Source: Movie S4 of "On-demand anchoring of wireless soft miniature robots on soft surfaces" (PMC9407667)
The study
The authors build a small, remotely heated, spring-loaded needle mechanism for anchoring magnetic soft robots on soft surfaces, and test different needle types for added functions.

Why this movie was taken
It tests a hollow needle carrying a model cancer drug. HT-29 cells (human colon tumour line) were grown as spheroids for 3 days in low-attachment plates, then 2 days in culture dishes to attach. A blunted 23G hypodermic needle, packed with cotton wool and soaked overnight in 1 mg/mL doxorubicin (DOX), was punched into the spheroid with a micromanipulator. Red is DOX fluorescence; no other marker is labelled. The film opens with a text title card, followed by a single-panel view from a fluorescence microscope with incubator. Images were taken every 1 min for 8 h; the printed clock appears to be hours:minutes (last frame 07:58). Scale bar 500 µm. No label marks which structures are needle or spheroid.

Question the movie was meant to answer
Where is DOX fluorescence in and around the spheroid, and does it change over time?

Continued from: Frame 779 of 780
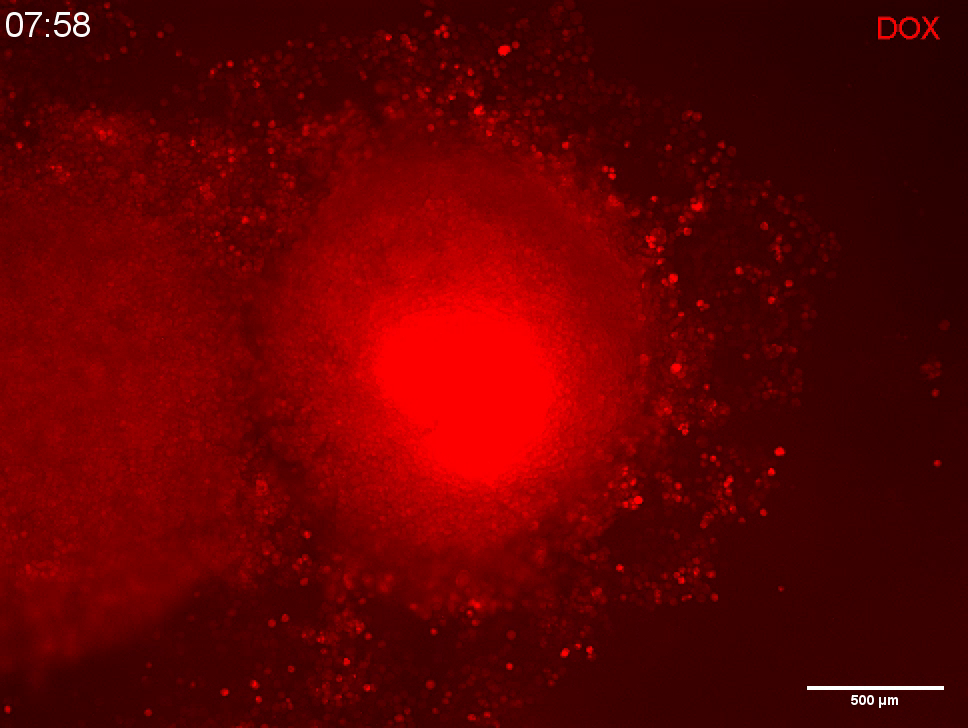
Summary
HT-29 cells form a dense core with an attached epithelial skirt. A drug-soaked needle inside the core acts as a local doxorubicin reservoir, and packed, drug-binding cells should slow diffusion away from it. During the first 30 minutes, transmitted light showed only a brief, slight shift of tissue beside the needle. When the DOX channel appeared at 00:32, signal was already concentrated at the needle mouth, with a weaker halo. From 01:14 loose cells, already bright, landed on the skirt beside the needle, while resident skirt cells brightened gradually around the margin. Until about 04:50 the outer core and the untouched neighbouring mass brightened at nearly the same rate. From about 04:15 the skirt began to pull apart; between 04:56 and 05:26 core tissue at the needle mouth was carried about 80 µm deeper, and the sheet along the shaft tore and recoiled. The patch and halo then grew at an increasing rate to 07:58, faster than the neighbouring mass. After about 06:44 the core spread slightly outward. Continued release with penetration is the likeliest cause of the late excess in the core. Weakened adhesion could come from drug injury, mechanical tension or light stress.

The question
The movie answers this partly. DOX fluorescence is strongest at the needle mouth inside the core, falls off across the core, and appears more weakly in skirt cells and the neighbouring mass. It does change. The halo rises steadily from 00:32 to about 04:50 (frames 333-591), but no faster in the outer core than in the neighbouring mass, so that rise is not clearly needle-specific. The source shifts with the tissue at 04:56-05:26 (frames 597-627). From then to 07:58 (frames 627-779) the saturated patch widens from about 0.42 to 0.69 mm, and the outer core gains up to about twice as fast as its neighbour, still accelerating at the end. Frames before 333 lack the DOX channel, so the first half hour is unknown. Saturation, scatter, autofluorescence and tissue movement prevent measurement of dose or penetration depth. Without drug-free needle and viability controls, neither all the signal's origin nor cell killing is established.

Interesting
1. Two kinds of bright skirt cell appear. Some arrive already bright beside the needle and move; most others brighten slowly in place all round the margin. The first may be loaded cells shed from the punctured core, the second may take drug from the medium. Confidence is high for the two patterns, low for the origins. Test by labelling core cells before puncture, sampling or perfusing the medium, and comparing drug-free needles and a distant spheroid.

2. The skirt begins to part at about 04:15, before the source moves, then tears and recoils near 05:20 while margin cells hold. The order suggests that a sheet under tension lost its hold and the core then deformed, but needle movement remains possible. Confidence is high for the order and recoil, low for the cause. Test with E-cadherin and actin reporters, myosin inhibition, caspase and membrane-integrity dyes, drug-free needles and reduced illumination.

3. The core's signal pulls ahead of the neighbouring mass only after the shift. Movement might have reopened a blocked outlet or torn new paths through the tissue; swelling tissue and scatter from a larger saturated source are alternatives. Steady margin cells argue against refocusing. Confidence is moderate for the timing, low for the cause. Test with three-dimensional unsaturated imaging, a fiducial on the needle, and an inert dye of similar size.

